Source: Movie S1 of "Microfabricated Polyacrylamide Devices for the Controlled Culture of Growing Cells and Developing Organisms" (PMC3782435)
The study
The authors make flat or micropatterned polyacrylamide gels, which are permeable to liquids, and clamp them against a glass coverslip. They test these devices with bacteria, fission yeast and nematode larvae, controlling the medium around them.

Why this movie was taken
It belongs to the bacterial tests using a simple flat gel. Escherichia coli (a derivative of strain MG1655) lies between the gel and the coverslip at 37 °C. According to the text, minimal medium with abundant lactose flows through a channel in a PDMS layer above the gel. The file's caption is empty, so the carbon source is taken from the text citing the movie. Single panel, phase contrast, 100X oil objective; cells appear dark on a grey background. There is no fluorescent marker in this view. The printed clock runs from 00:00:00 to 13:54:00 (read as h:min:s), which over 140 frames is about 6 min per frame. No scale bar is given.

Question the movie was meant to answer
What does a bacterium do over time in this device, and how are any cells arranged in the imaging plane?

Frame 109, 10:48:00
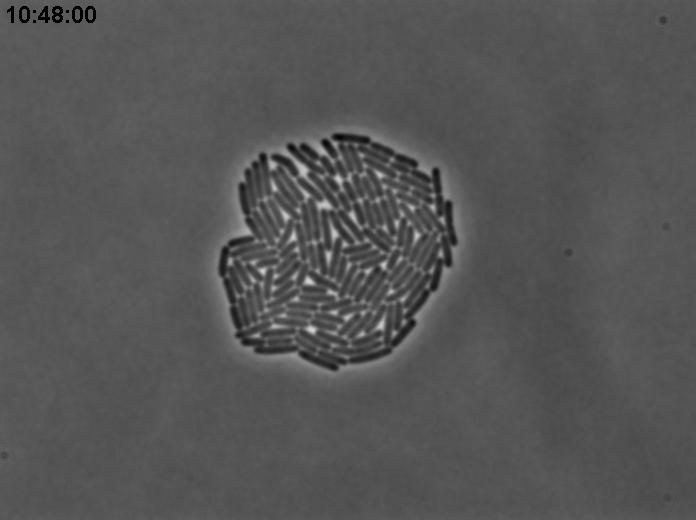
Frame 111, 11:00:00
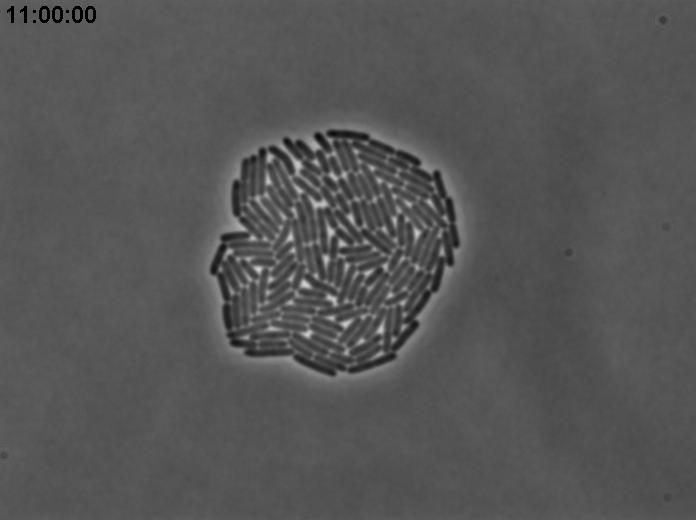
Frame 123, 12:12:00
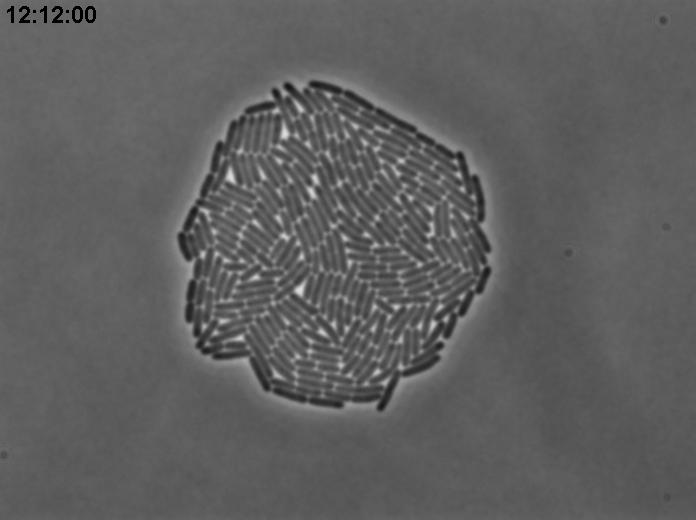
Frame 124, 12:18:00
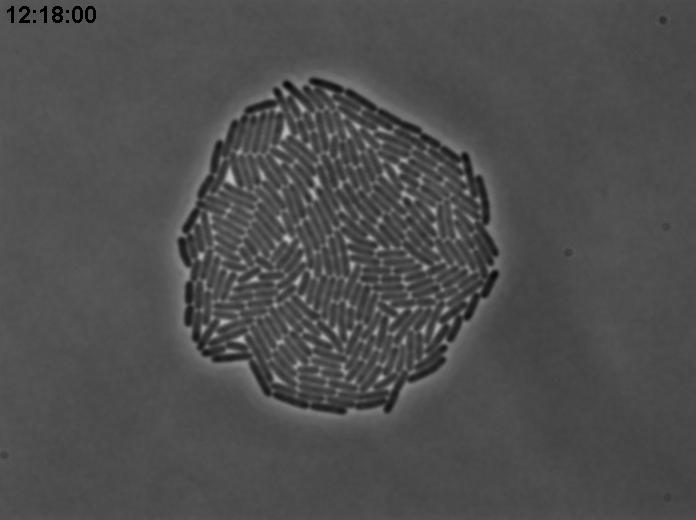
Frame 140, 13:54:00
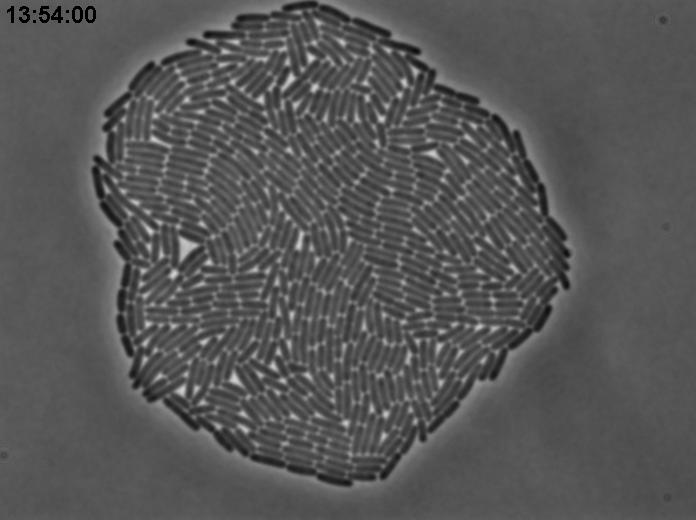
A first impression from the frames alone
A straight rim facet of end-to-end rods folds inward, perhaps because tangential rods elongate faster than the perimeter can grow. Seen: around 12:12-12:18 this flank is a nearly straight chain of edge rods backed by parallel rows. By 12:42 it has a step, by 13:06-13:30 an inward cleft with a rod jutting out, and by 13:54 the cleft is largely filled. Geometry: if a compact sheet's area doubles in about 90 min, its perimeter needs about 180 min to double, but rods lying along the rim double their own length in about 90 min. Inference: a tangential rim always has excess length, which it must lose by folding, shingling or passing rods inward. This would link the rim alignment in the notes to the repeated clefts at 09:54, 10:06 and 13:06 as one process, and would make edge alignment self-limiting. Unequal push from the interior patches is the main alternative.

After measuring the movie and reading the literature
One straight colony edge stretches, then kinks
In one bacterial colony, one straight chain of edge cells stretched as fast as its cells grew for about half an hour, then a cell slid over its neighbour and the chain kinked into a cleft that later partly closed.

A single E. coli grows into a one-cell-thick disc with rods lying along most of its edge. The first reader saw a straight stretch of rim kink into a cleft and proposed that edge rods elongate faster than the perimeter can grow. Two things were not tested: force, and the full length measurement on any second facet. The cause is therefore inferred.

The event is real. At frames 118-124 the upper-right flank is an end-to-end chain. At 125 a mid-chain rod rides over its neighbour; by 132 the rod behind it has turned steeply and forms the cleft wall; by 140 the cleft is partly filled. It does not fold inward: the floor moves outward but lags. One image interval appears missing exactly at the onset, since area and rod elongation both double there, so the order of events at onset is unresolved.

The premise holds in this colony. Tangential rim rods elongate at 0.456 per hour (66 tracks), like bulk and area, while the perimeter grows at 0.225.

How the excess was lost differs from the proposal. In the one facet followed, the ends separated as fast as the rods grew for 36 min (0.452 against 0.442 per hour), with no visible slack. Afterwards they separated at about 0.42 of area growth, and summed rod length over chord rose from 1.055 to 1.152 in three frames. Among 50 rim joints, 15 lagged behind 0.75 of area growth and 35 did not. I infer that a compressed chain gave way at one joint.

Several results count against a wider claim. Tangential patches around the rim stretched along it at only 0.29 per hour, below rod rate. Lagging joints do not predict cleft deepening (rho -0.02) and predict depth weakly. Rods were mostly tangential before 3 of 5 measured clefts and mixed before 2. The facet lagged its shoulders before any slack, which favours the main rival, unequal push from interior patches; yet local strain in this sector does not fit that rival cleanly either. One movie does not separate them. The other movies could not test it or were not tracked.

The source paper's text passages and Figure 3 report monolayer growth and rates only. Tangential edges and isotropic expansion are published (PMC6180060), and growth-driven local buckling is known in chains (PMC6533293, PMC13506060). What remains is one rod-by-rod case of a rim chain failing: a new case of a known kind.

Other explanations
(1) Unequal interior push, tangential rows giving little outward growth while flanking patches push out; main driver with probability 0.35. For: the facet fell from 0.976 to 0.938 of the equivalent radius at 55 deg before any slack (fr 118-124) while 90 deg rose from 1.018 to 1.054; radial-rod windows extend along the edge normal at a median 0.35 /h, strongly tangential ones at 0.06. Against: in this sector tangential windows showed the reverse (30 deg, fr 112-118: tangential 0.00, normal 0.27, n 3; 45 deg, fr 126-132: 0.02 and 0.34, n 5), figures that fit neither account before the cleft and are too few to rely on; and it does not alone explain rod length/chord rising with overriding. The two accounts share rods growing along their axis and are not separated here. (2) A jam at the right-hand corner stops the ends separating: compatible, not tested, about 0.05 alone. (3) Drift, focus, repeated frames or clock: excluded as the source of the cleft; the missing interval affects its apparent speed; below 0.03. (4) Sticky poles or a gel flaw: no marker, not excluded, about 0.07.

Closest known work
Nearest, opened in passages: PMC6180060, E. coli monolayers under agarose. Same: tangential alignment at the edge and isotropic expansion with uniform growth, radial rate near half the growth rate, so the twofold mismatch follows from its results. Left as new: one rim chain followed rod by rod from full-rate stretching to a slipped joint and cleft; the passages returned follow no rim joints or clefts. Others opened in passages: PMC6533293, chaining B. subtilis buckles and has edge instability at a critical length set by friction, but its chains are linked; PMC13506060, E. coli chains in a liquid crystal buckle locally, not at a colony rim; PMC5856753, daughter pairs buckle through polar adhesion; PMC5493792, cells at the front lie parallel to it, front roughness, and simulations forcing alignment. Abstract only: PMC9653230. Not opened: Boyer 2011, buckling in ordered bacterial colonies, cited by PMC5856753.

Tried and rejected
First mask perimeters were noisy and the frame 81 mask failed, so a smoothed contour was used. Automatic tracking lost the third rod family after 127. Rod-fate counts (97% stay in the rim) run against loss of rods from the rim, but tracks end at division, so they are biased and not used. Summed tangential rim length rose 439 to 1219 px over frames 100-140 (ln 1.02) where retained rods would have gained about 1.9, implying loss; this depends on a distance cut-off and ignores entering rods. Strain by sector had only 3-5 windows each. Two growing-rod simulations without forced alignment gave 64-67% tangential rims, lagging joints (51% and 32%) and hull notches, but were under-relaxed (area rate 0.69 of growth), so they are not evidence. Rod orientation before the left cleft near frame 97 was judged by eye only.

